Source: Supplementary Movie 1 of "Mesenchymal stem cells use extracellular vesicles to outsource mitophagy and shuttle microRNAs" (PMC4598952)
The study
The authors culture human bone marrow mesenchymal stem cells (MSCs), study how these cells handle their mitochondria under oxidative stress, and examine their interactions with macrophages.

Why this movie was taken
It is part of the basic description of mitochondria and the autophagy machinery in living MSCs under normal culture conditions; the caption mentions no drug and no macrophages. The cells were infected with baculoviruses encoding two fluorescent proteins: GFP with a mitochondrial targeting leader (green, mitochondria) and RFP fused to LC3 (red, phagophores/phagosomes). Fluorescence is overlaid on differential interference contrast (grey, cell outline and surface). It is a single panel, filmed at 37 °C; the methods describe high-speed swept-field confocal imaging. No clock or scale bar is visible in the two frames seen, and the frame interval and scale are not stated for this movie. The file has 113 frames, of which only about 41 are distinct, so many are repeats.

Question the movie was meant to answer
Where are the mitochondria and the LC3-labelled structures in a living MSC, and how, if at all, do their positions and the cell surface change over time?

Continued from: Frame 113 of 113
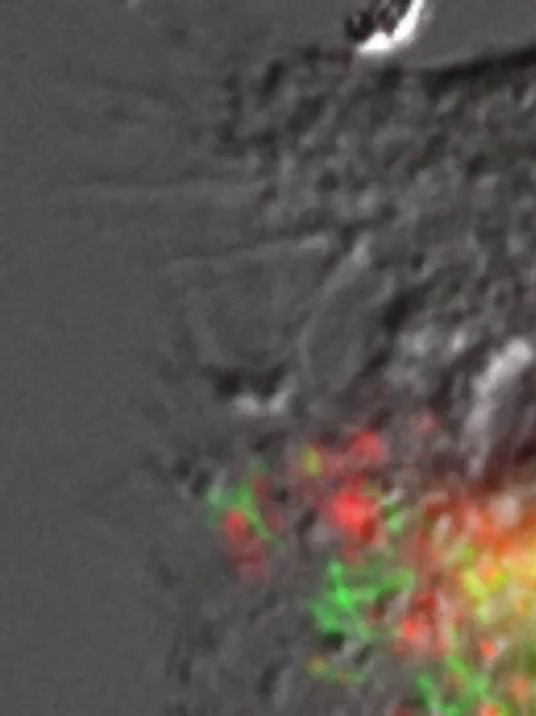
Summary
The visible corner of this mesenchymal stem cell keeps most mitochondria in a network toward the cell body, probably perinuclear, and remodels a few in its thin periphery, where LC3 structures also gather. Motors on microtubules probably move both, while actin and myosin reshape the surface. The file holds only 15 distinct images, each repeated for about eight frames, so nothing is seen between them; no clock or interval is given, so times are frame numbers. At frame 1, LC3 was already punctate, consistent with basal autophagy. The corner then spread outward with large ruffles while a branched peripheral mitochondrion stretched (9) and apparently divided (17). LC3 puncta stayed at the tips of another mitochondrion (25–33). By frame 57 the outer edge held a large LC3 mass without visible GFP and a smaller one overlapping a mitochondrial rod. A ring-like mitochondrion overlapped LC3 at 81, lay within a tapered LC3 structure nearer the ruffling corner at 89, had about 40% less GFP at 97 and was gone at 105. Ruffles rose and subsided; bumps, probably blebs, lined the edge at 105 as the corner drew in, and the thick cytoplasm had withdrawn further by 113.

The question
The movie answers this partly. It clearly shows mitochondria concentrated toward the cell body, with a few reaching the periphery, and LC3 structures both around the network and at the edge (1, 33, 57, 89). Positions, shapes and pairings change repeatedly, and the surface spreads, ruffles, flattens and finally retracts (1–9, 33, 89, 105–113). Some mitochondrion–LC3 pairs appear to travel together, best seen at 81–89, where the mitochondrion kept nearly all its GFP. Individual identities are less certain, because objects change between recorded images and may leave focus. Overlap does not prove enclosure, and no mitochondrion is seen leaving the cell. Without a scale or interval, speeds and distances cannot be given.

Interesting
First, the mitochondrial ring inside LC3 lost about 40% of its GFP while the LC3 there nearly doubled (89–97) and a nearby mitochondrion did not dim. This could be capture followed by acidification, since EGFP (pKa 5.9) fades in acid before mRFP (pKa 4.5) (PMC4207750). Confidence is low: edge GFP also fell by about a third at 65 and was back at 73, if that was the same rod, so defocus or tilt fits too. Fast z-stacks with an acid-sensitive mitochondrial reporter such as mt-Keima, with and without bafilomycin, or correlative electron microscopy, would test it.

Second, LC3 often sat at mitochondrial tips (17–33, 97–113), perhaps marking tethering or local phagophore formation. I am moderately sure of the recurring contact, but not of its cause. Compare contact durations with randomised positions, then use lipidation-deficient LC3 to control for aggregates and label ATG5 or WIPI2 to mark forming phagophores.

Third, large LC3 masses without visible GFP gathered at the moving edge (57, 81), suggesting that autophagic vesicles or lysosomes may go there without mitochondria. In HEK293T cells, acidic LC3 vesicles move outward more often than neutral ones, and in these cells and astrocytes they are commoner at the periphery (PMC8732932). I am fairly sure the masses were there, but unsure of their identity or any link to ruffling. LAMP1 labelling, Rac1 or Arp2/3 inhibition and kinesin-1 depletion would help.

